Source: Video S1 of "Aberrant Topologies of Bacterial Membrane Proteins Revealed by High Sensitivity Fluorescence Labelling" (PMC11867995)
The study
The authors develop fluorescence labelling methods, with up to single-molecule sensitivity, to find which side of the cytoplasmic (inner) membrane a protein is on in living Escherichia coli. They apply them to proteins of the Tat protein transport system and to a soluble reporter.

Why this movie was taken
It is part of testing a reporter and dye pair. The reporter, dL5, is a soluble protein expressed without a bacterial targeting signal. It makes malachite green dyes fluoresce when it binds them. The dye here, se-red-xc, does not cross mammalian cell membranes. The cells are the tat deletion mutant DADE, which grows as chains: neighbouring cells have fully separate inner membranes but a contiguous periplasm. Fluorescence is shown in greyscale; red lines are overlaid cell outlines. Illumination was stroboscopic (laser 33.3 ms on, 99.9 ms off). The printed clock runs from 0 to 28 s; playback is 20 frames per second, 2.7x actual speed. Scale bar 2 µm.

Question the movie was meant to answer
Where in the chain is the labelled dL5 signal, and how does its position change, if at all, relative to the cell outlines over time?

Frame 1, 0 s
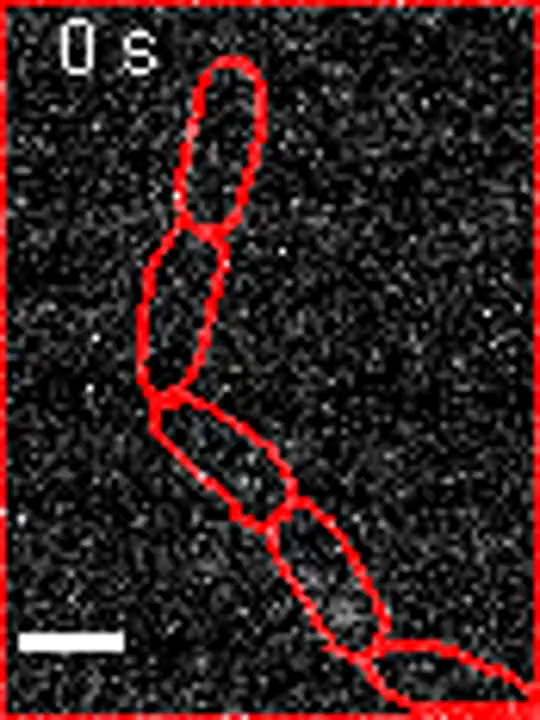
These E. coli form a chain because DADE lacks the Tat system; in other work, this is traced to failed export of the amidases AmiA and AmiC, which cut the shared wall between daughters. Each cell has its own cytoplasm closed off by its inner membrane, while the periplasm runs on from cell to cell. dL5 carries no targeting signal, so it should stay in the cytoplasm where it is made. Its dye, se-red-xc, lights up only when dL5 grips it, so signal requires both on the same side of the membrane. Dye that enters the cytoplasm should give signal confined to single cells, whereas dL5 that reached the periplasm could pass along the chain.

Four whole cells and part of a fifth are in view, and most are no brighter than the noise outside them, so few dL5–dye complexes are detectable. The fourth cell holds a faint, diffuse patch inside its outline, near the junction with the fifth. That may be one or a few complexes blurred by diffusion, since a small soluble protein can travel roughly a micrometre in the cytoplasm during a 33 ms exposure. One frame cannot separate cytoplasm from overlying periplasm; whether the signal crosses the junction will be more telling.

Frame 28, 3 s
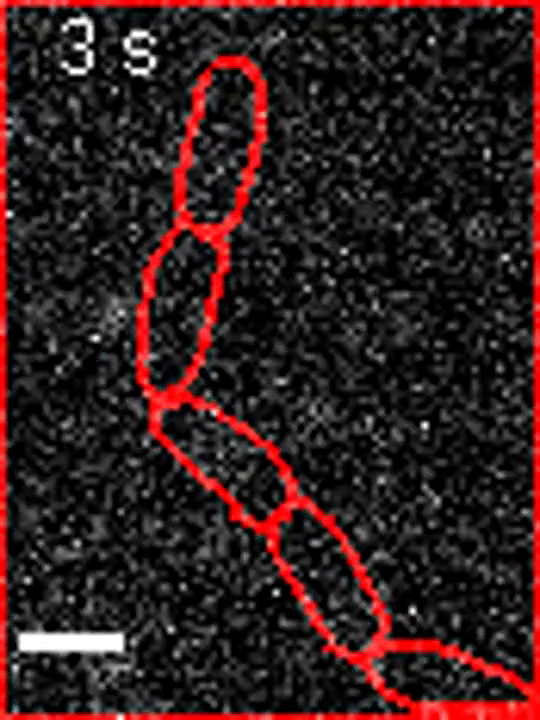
The dL5–dye signal is mobile within the fourth cell and also reaches both of its neighbours, which a complex held in one cytoplasm could not do. From the patch near the fifth cell it moves to one flank, and at about 0.9 s it lies on the third–fourth corner and a short way along the third cell's flank. By 1 s it is a compact spot on the fourth cell's opposite shoulder, then a diffuse patch around mid-cell heading toward the fifth.

From about 2.3 to 3.2 s it is a bright spot at the fourth–fifth junction, several times inside the fifth cell's pole and once back in the fourth's. It is next a compact spot on the fourth cell's flank, then is lost in noise. A shared periplasm is the natural route, although polar cytoplasm lies within the blur and two complexes could take turns. The faint patch now beside the second cell lies about 0.7 µm outside its outline, so it is probably extracellular dL5–dye.

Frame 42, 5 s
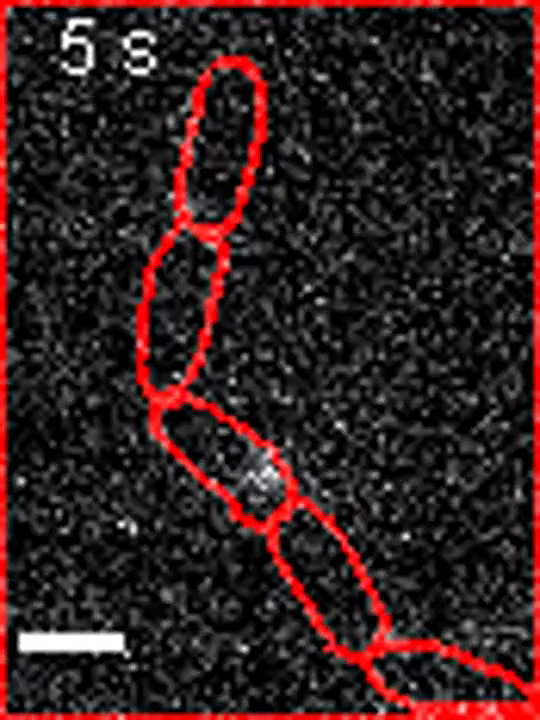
The dL5–dye signal now moves from the fourth cell into the third, in steps short enough to follow. It reappears at the edge of the third–fourth junction, on the fourth cell's side, late on the 3 s clock. About 0.13 s later and 1.1 µm away it is a diffuse patch inside the third cell beside that junction. It then gathers on one flank, runs to the opposite pole and reaches the second–third junction late on the 4 s clock. By 5 s it is back inside the third cell, near the fourth.

The simplest reading is one complex moving through the shared periplasm, because closed inner membranes should prevent a cytoplasmic protein from changing cells. Signal along the cell edge and at both junctions fits this, while a broad patch inside the outline could be periplasm seen from above. Untargeted dL5 would then have reached the periplasm by an unknown route, perhaps leakage or lysis. A second complex lighting up as the first faded is possible but less likely. The extracellular patch, briefly present alongside the chain's signal and so a separate emitter, has faded.

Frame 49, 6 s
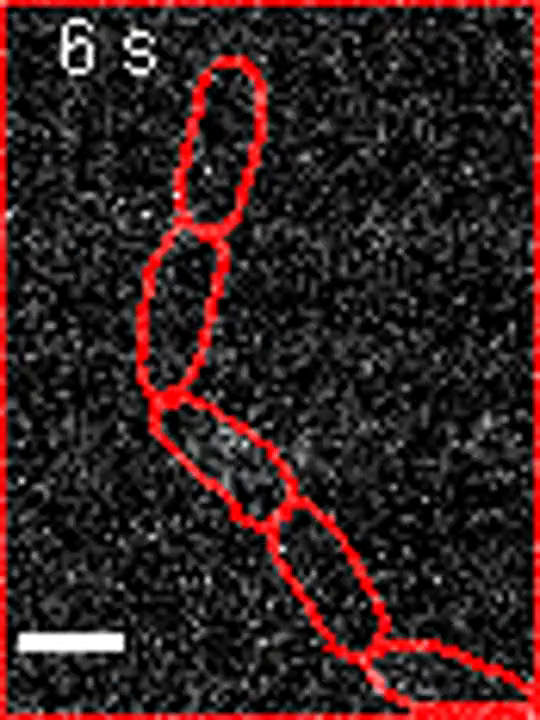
The dL5-dye signal keeps ranging rapidly around the third cell, and one brief visit to its border with the fourth strengthens the shared-periplasm reading. A compact spot appears at the third-fourth junction, on the fourth cell's side, and about 0.13 s later signal lies on the opposite flank of the third cell. It then spreads across that cell's width, sharpens against the other flank, and by 6 s is thinly smeared over much of the cell.

This alternation is what a molecule moving in a thin shell could produce: at the flanks the periplasm is seen edge-on, so motion projects into a compact spot, whereas over the cell's face the same motion spreads out. A cytoplasmic molecule could also touch the flanks, but would not cross into the fourth cell. Outline error and blinking of separate complexes still leave room for doubt. The faint haze just outside the third cell is barely above noise.

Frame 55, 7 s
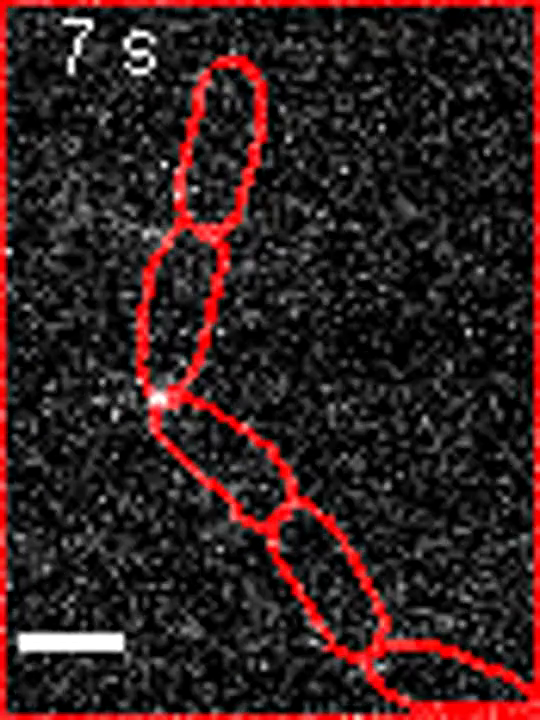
The dL5-dye complex works its way to the end of the third cell and reaches its junction with the second, where the two cells should share periplasm. The signal moves from a broad patch across the third cell's face to a compact spot on one flank near the second cell, then to the opposite flank. It brightens there into a sharp spot, and about 0.13 s later appears at the second-third junction, slightly on the second cell's side. By 7 s it is a bright point at the junction's outer corner.

These short successive steps favour one complex travelling over several separate ones lighting up in turn. Its hugging of the cell edge and junction adds support for the periplasm. The sharpness probably means it moved little during those exposures, perhaps because the space narrows at the constriction. The cytoplasmic pole of either cell lies within the blur, and a complex stuck to the outer surface is also possible, so entry into the second cell's periplasm is not yet shown.

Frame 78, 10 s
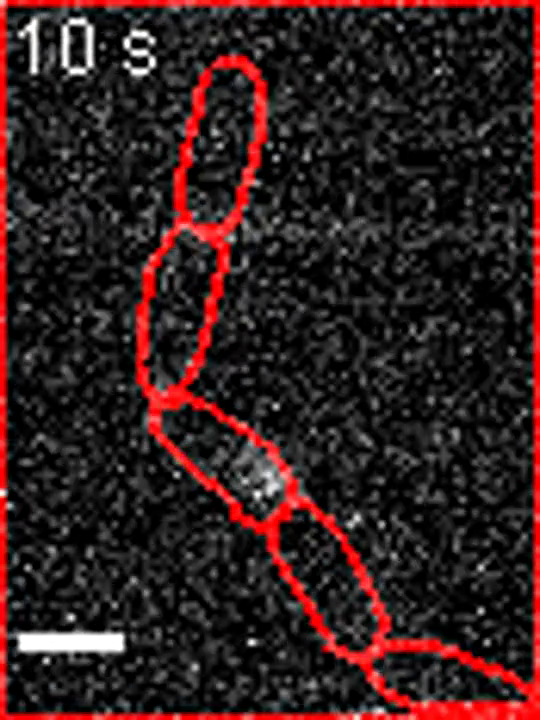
The dL5–dye complex did not go on into the second cell but turned back, and it now ranges along the whole third cell. From the second–third junction it switches flanks, spreads over the cell's face and reaches mid-cell late on the 8 s clock. At 9 s it is a sharp spot on the flank near the second cell, touches that junction again, and returns along the flank. Within about 0.3 s it has covered roughly 2.7 µm to a sharp spot at the third–fourth junction, on the fourth cell's shoulder. By 10 s it is a broad patch inside the third cell's outline again.

Such travel suits a freely diffusing small protein and argues against a complex stuck to the outer surface. Speed alone cannot separate cytoplasm from periplasm; sharp at edges and diffuse over the face still favours the periplasm.

A second complex is probably present: near 10 s a spot recurs beside the first–second junction while the first complex is still in the third cell. Weaker spots at the fourth–fifth junction at 8 and 9 s may be another brief emitter.

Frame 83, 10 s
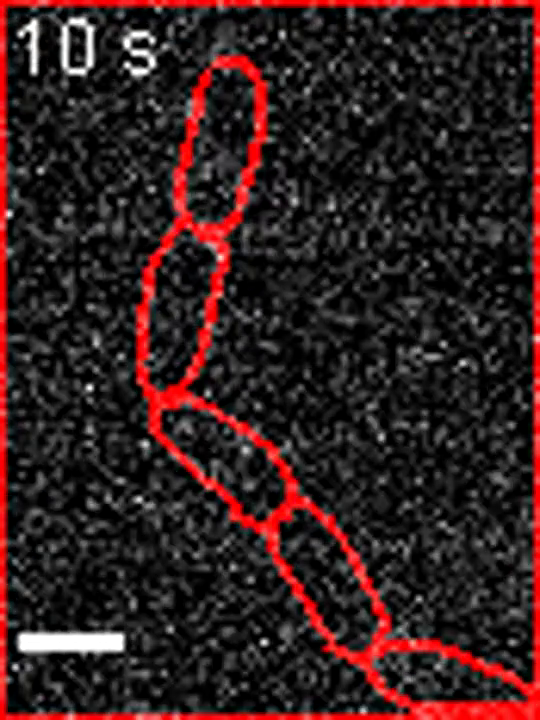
The dL5-dye complex makes another short visit to the third-fourth junction, returns along the third cell's flank, and then fades almost into the noise. From the broad patch near the fourth cell, the signal shrinks to a spot at the junction's outer corner, and 0.13 s later it is a bright, compact spot just inside the adjoining flank of the third cell. It weakens there and becomes a doubtful haze farther along the cell, and by the end no cell clearly stands out.

The corner position suits a molecule in the periplasm between the two cells, but the bright flank spot lies slightly inside the outline. At this resolution it could be periplasm or nearby cytoplasm, so it adds little to the case. The stepwise dimming could be the complex moving fast enough to spread its light too thinly, moving out of focus or blinking. Bleaching or dye release is also possible; signal returning nearby would favour a temporary loss.

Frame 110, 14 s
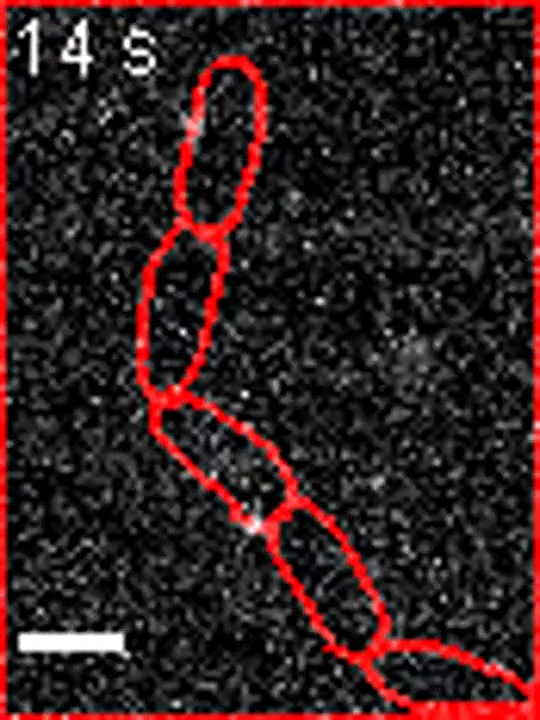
The dL5–dye signal has come back in the third cell after only about 0.3 s, so the fading was probably temporary (fast motion, defocus or blinking), not permanent bleaching, although a fresh complex could have replaced it. By 11 s it is a diffuse patch, then a weak spot on one flank, and next it works around the end toward the fourth cell. It goes on to a sharp spot on the opposite flank near the second cell, the third–fourth junction, back near the second cell, and by 14 s the outer corner by the fourth. These end-to-end trips, each taking about half a second, fit a freely diffusing protein.

The compact spots on the outline still favour the periplasm. Repeated visits to both ends without clear passage onward suggest that reaching a constriction does not guarantee crossing it. A patch on the first cell's flank, present alongside the third-cell spot, is probably a second complex, as suspected near the first–second junction at 10 s. Haze drifting well outside the chain is probably released dL5–dye.

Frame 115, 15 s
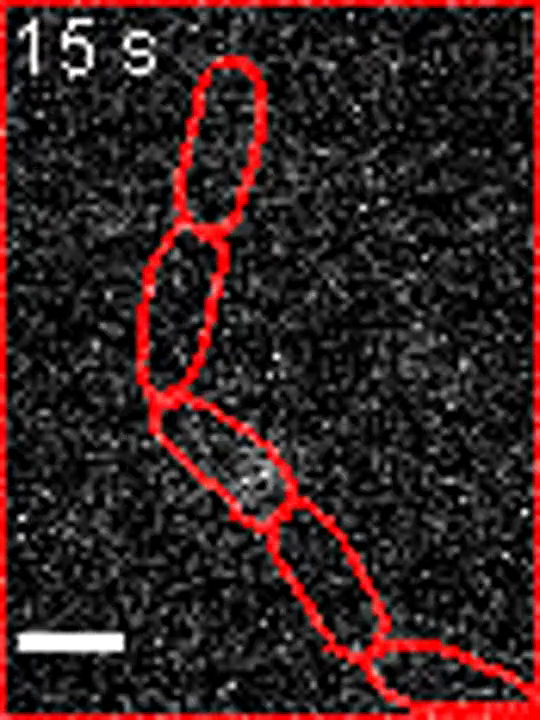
The dL5–dye complex traces the boundary of the third cell, which strengthens the periplasmic reading. From one outer corner of the third–fourth junction, its signal stretches along the junction to the opposite corner, then lies as a streak along the adjoining flank. It tightens there into a bright spot and moves about a micrometre along the flank toward mid-cell, before spreading over the cell's face by 15 s.

Five successive positions at the edge, with blur drawn out along it, are what a thin shell would produce; a cytoplasmic molecule should wander inward more often. The submicrometre to one-micrometre steps in about 0.13 s are also modest for a small cytoplasmic protein, though slower diffusion is only suggested. Passing along the junction probably means moving within the periplasm between the two cells, yet the complex again returns to the third. The first cell's patch is gone, as expected if a second complex there blinks or moves too fast to see.

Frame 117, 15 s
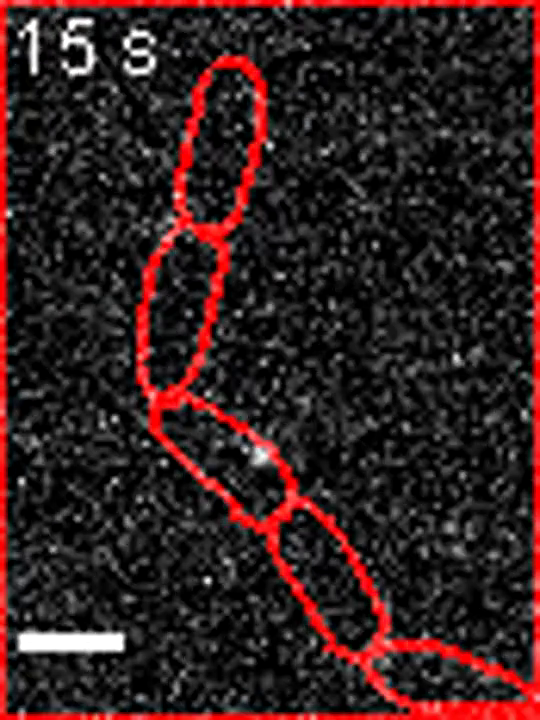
The dL5-dye complex stays in the third cell and passes from that cell's face to one flank, repeating the diffuse-then-sharp pattern. Its signal is a broad patch near the fourth cell, weakens about 0.13 s later while still spread over the same region, then gathers into a bright, compact spot on the flank roughly half a micrometre away. The recovery in brightness shows that the dimming was not lasting loss of signal; probably the same light was spread over a larger area as the complex moved, though slight defocus could contribute.

This is what a thin periplasmic shell would give, seen face-on and then edge-on. The spot's centre lies just inside the outline, however, so a cytoplasmic complex briefly slowed near the inner membrane would look much the same. With no crossing into a neighbour, these moments repeat the earlier evidence for the periplasm without adding a decisive test.

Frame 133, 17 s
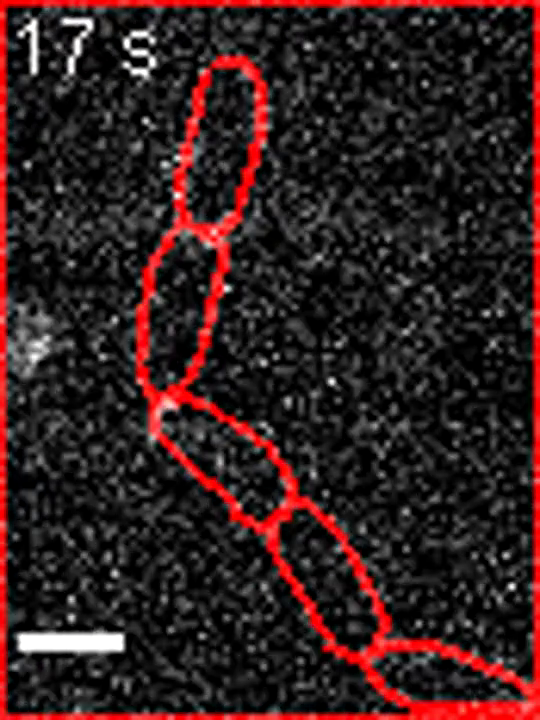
The dL5–dye complex makes a short visit to the fourth cell, then runs the length of the third and lingers at its end beside the second. From the third cell's flank it appears, 0.13 s later and about 1.5 µm away, as a spot on the fourth cell's flank just past the junction. It almost vanishes, then returns at the third–fourth corner on the third cell's side. Touching the outline on both sides of one junction within about 0.3 s favours the shared periplasm.

From the other corner of that junction it reaches the opposite flank about 0.4 s later, some 2 µm away. It then touches the outer corner next to the second cell, fades, and by 17 s curves around the third cell's pole and along the junction. That curved blur is what movement in the thin space around a pole would produce, although the polar cytoplasm remains within the blur. The complex still does not clearly enter the second cell.

A new diffuse patch well outside the chain coexists with the polar signal, so it is a separate emitter, probably dL5–dye released by lysed or leaky cells, or dye bound to debris.

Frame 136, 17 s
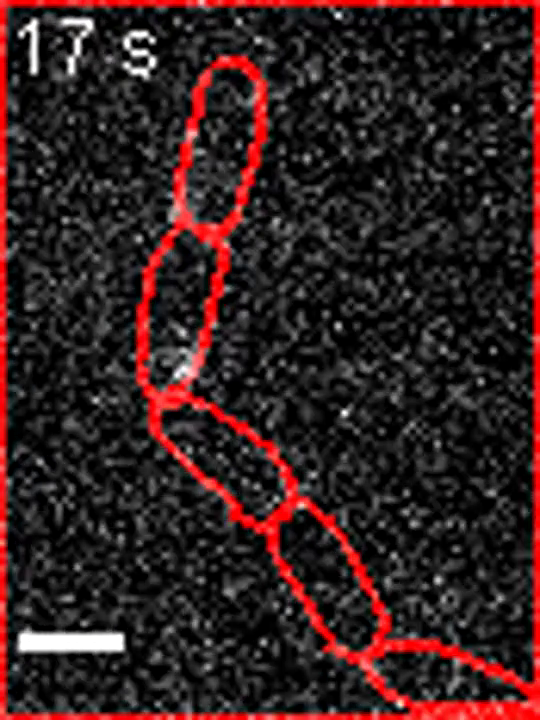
The dL5–dye complex now passes from the third cell into the second, the crossing that earlier visits to this junction had left unproven. Its signal goes from one corner of the third cell's pole to the opposite shoulder, gathers into a bright spot on the junction itself, and 0.13 s later lies inside the second cell, brightest along the flank just beyond the constriction. Each step is only about half a micrometre, and the third cell's signal is gone once the second's appears, so one travelling complex is more likely than two taking turns.

Because the inner membranes of these cells are fully separate, the shared periplasm is the natural route. The brightness at the junction probably reflects brief slowing in the narrow constriction. The long stay in the third cell therefore looks like slow exchange, not cytoplasmic confinement. Movement over the outer surface remains possible but less likely.

The extracellular patch has vanished, consistent with loose material drifting away. A weaker spot on the first cell's flank near the first–second junction, close to where one appeared at 10 s, is probably a second complex.

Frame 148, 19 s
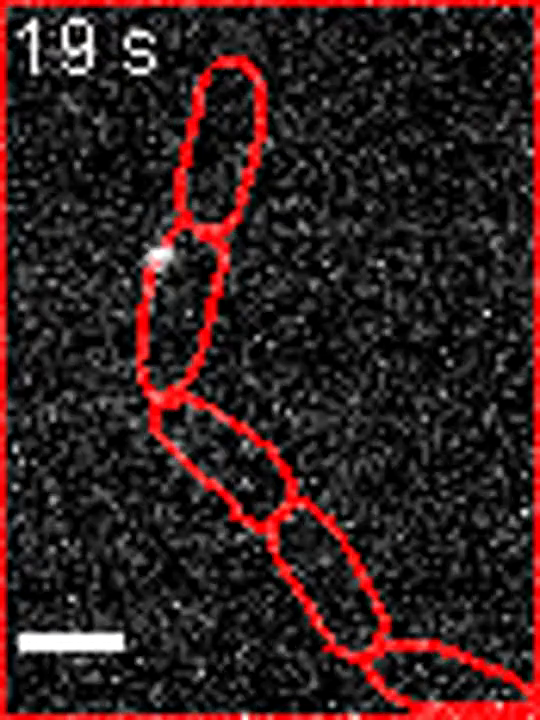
The dL5–dye complex now roams the second cell while the third stays dark, which supports the earlier reading that one complex crossed the junction. From the flank near the third cell, its signal moves to a compact spot on the opposite flank, fades to a faint haze, and gathers on the shoulder at the first–second junction, then just along the flank. It then thins to weak haze back along the cell, too dim to track confidently, before a bright spot returns on the flank near the first cell at 19 s.

Covering 1.5 µm, nearly half the cell's length, in about a quarter of a second suits free diffusion, so crossing a constriction apparently did not trap the complex. The spots lie on or slightly outside the outline, favouring the periplasm over cytoplasm, although outline error and transient outer-surface contact remain possible. The complex approaches the first cell without visibly entering it, as it often did at the third cell's ends, so constrictions probably slow exchange between cells.

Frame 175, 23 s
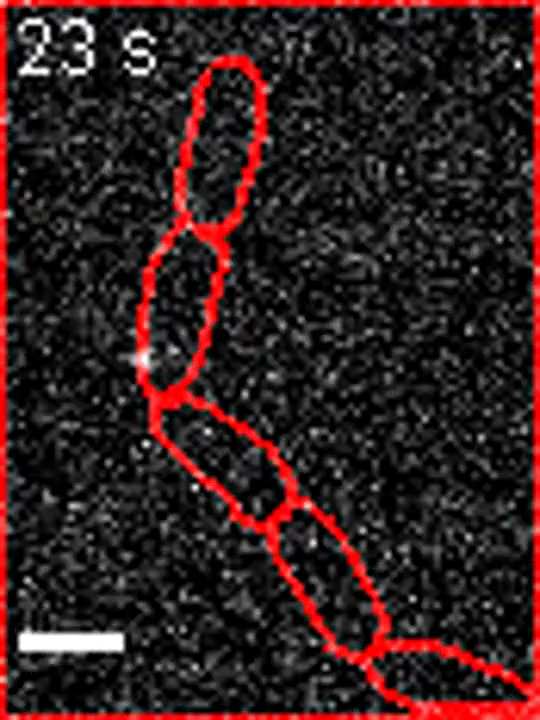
The dL5–dye complex enters the first cell, stays a little over a second and comes back, so it crosses this junction in both directions. From the second cell's flank, its signal spreads along the first–second junction and lingers there, shifting between its two sides. Just before 21 s it brightens on the junction, 0.13 s later it fills the first cell's near pole, and then it spreads up the first cell's face and flank. It ranges there, sometimes almost lost, and becomes a very bright spot on the flank near the second cell.

The return is also stepwise: from that flank to the pole, then a faint patch on the junction, then the second cell's flank about 0.7 s after the bright spot and 3 µm away. By 23 s it is on the opposite flank near the third cell.

A return trip between cells with separate cytoplasms is strong support for a shared periplasm, as are the edge-hugging spots and the junction-aligned blur. The complex is briefly lost during the return, so replacement by another is not excluded. The short visit also tempers my slow-exchange idea: crossing may be a matter of chance, with long and short stays.

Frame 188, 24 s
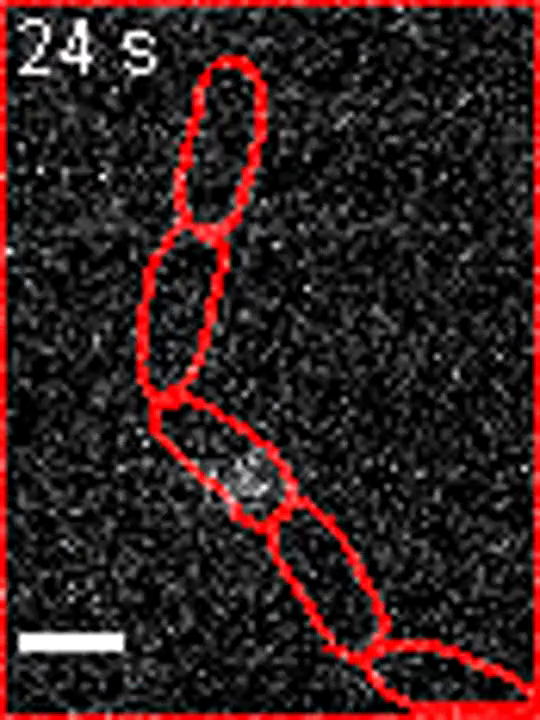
The dL5–dye complex returns from the second cell to the third, reversing the crossing seen at 17 s and adding to the case for a periplasm shared by both cells. It first switches flanks within the second cell, touches the second–third junction and its outer corner, and moves back along the second cell's flank before dropping briefly into noise. Signal then reappears on that flank and on the junction. About 0.13 s later it is a spot just inside the third cell's adjoining flank, and 0.13 s after that a broad patch toward the fourth cell, roughly 2 µm from the junction, while the second cell is dark.

Touching the junction and turning back before crossing fits undirected diffusion, with passage through the constriction a matter of chance. The compact signal at the flank and junction, then the diffuse patch over the third cell's face, again suits a thin shell. The brief loss before the junction leaves room for a second complex, but the crossing itself is followed step by step, which makes independent cytoplasmic emitters less likely.

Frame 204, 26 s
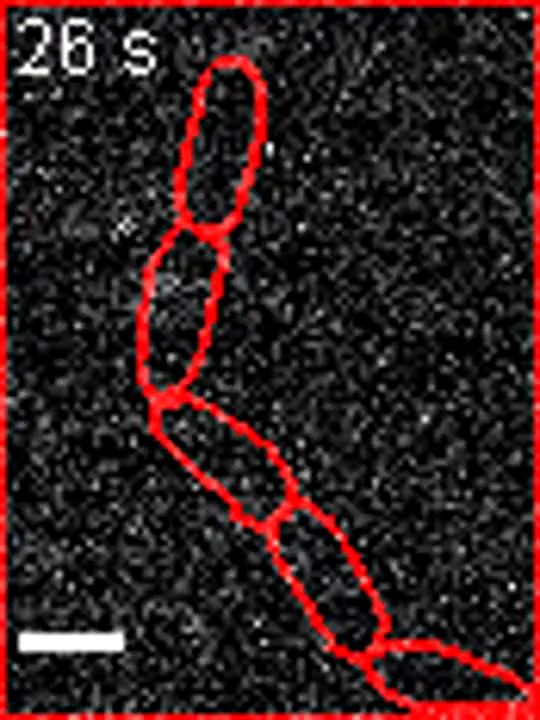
The dL5–dye complex goes back from the third cell into the second, so this junction is now crossed a third time, as expected if the two cells share a periplasm. Its signal spreads from near the fourth cell over the third cell's face, thins to faint streaks, then tightens into a spot on the opposite flank. About a quarter of a second later it is in the third cell's pole beside the junction, and 0.13 s after that on the second cell's side. It lingers around the junction and that pole for roughly 0.4 s, sharpens on the second cell's flank, and by 26 s is only a weak haze farther along the cell.

Back-and-forth passage suits undirected diffusion through an open constriction; the pause probably reflects the complex exploring the narrow polar space, where polar cytoplasm is not resolved from periplasm. Faint signal left in the third cell is barely above noise, but means a second complex cannot be ruled out.

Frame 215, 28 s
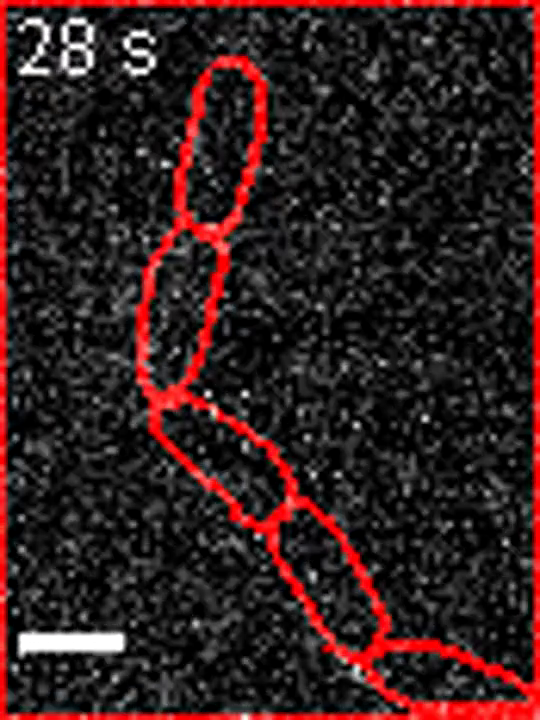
Two dL5–dye complexes are now present at once, in cells that are not neighbours. One stays in the second cell: its signal gathers on one flank at mid-cell, moves along that flank toward the third cell, and spreads across the pole to the opposite side. It then returns toward the first cell, brightens at the shoulder of their junction without clearly entering, and passes to the opposite shoulder inside the second cell. By 28 s it is lost in noise.

Meanwhile, signal recurs in the fourth cell for three successive moments: on a flank near the fifth, then about 1.4 µm away toward the third, then on the opposite flank near the third. Later traces at the fourth–fifth junction are barely above noise. The third cell stays dark between them.

Flank and junction positions still favour dL5 in the periplasm, by an unknown route. A second complex makes handovers with gaps less secure, so the step-by-step passages, across the second–third junction at 17, 24 and 26 s and into the first cell near 21 s, remain the better evidence for passage along the chain.

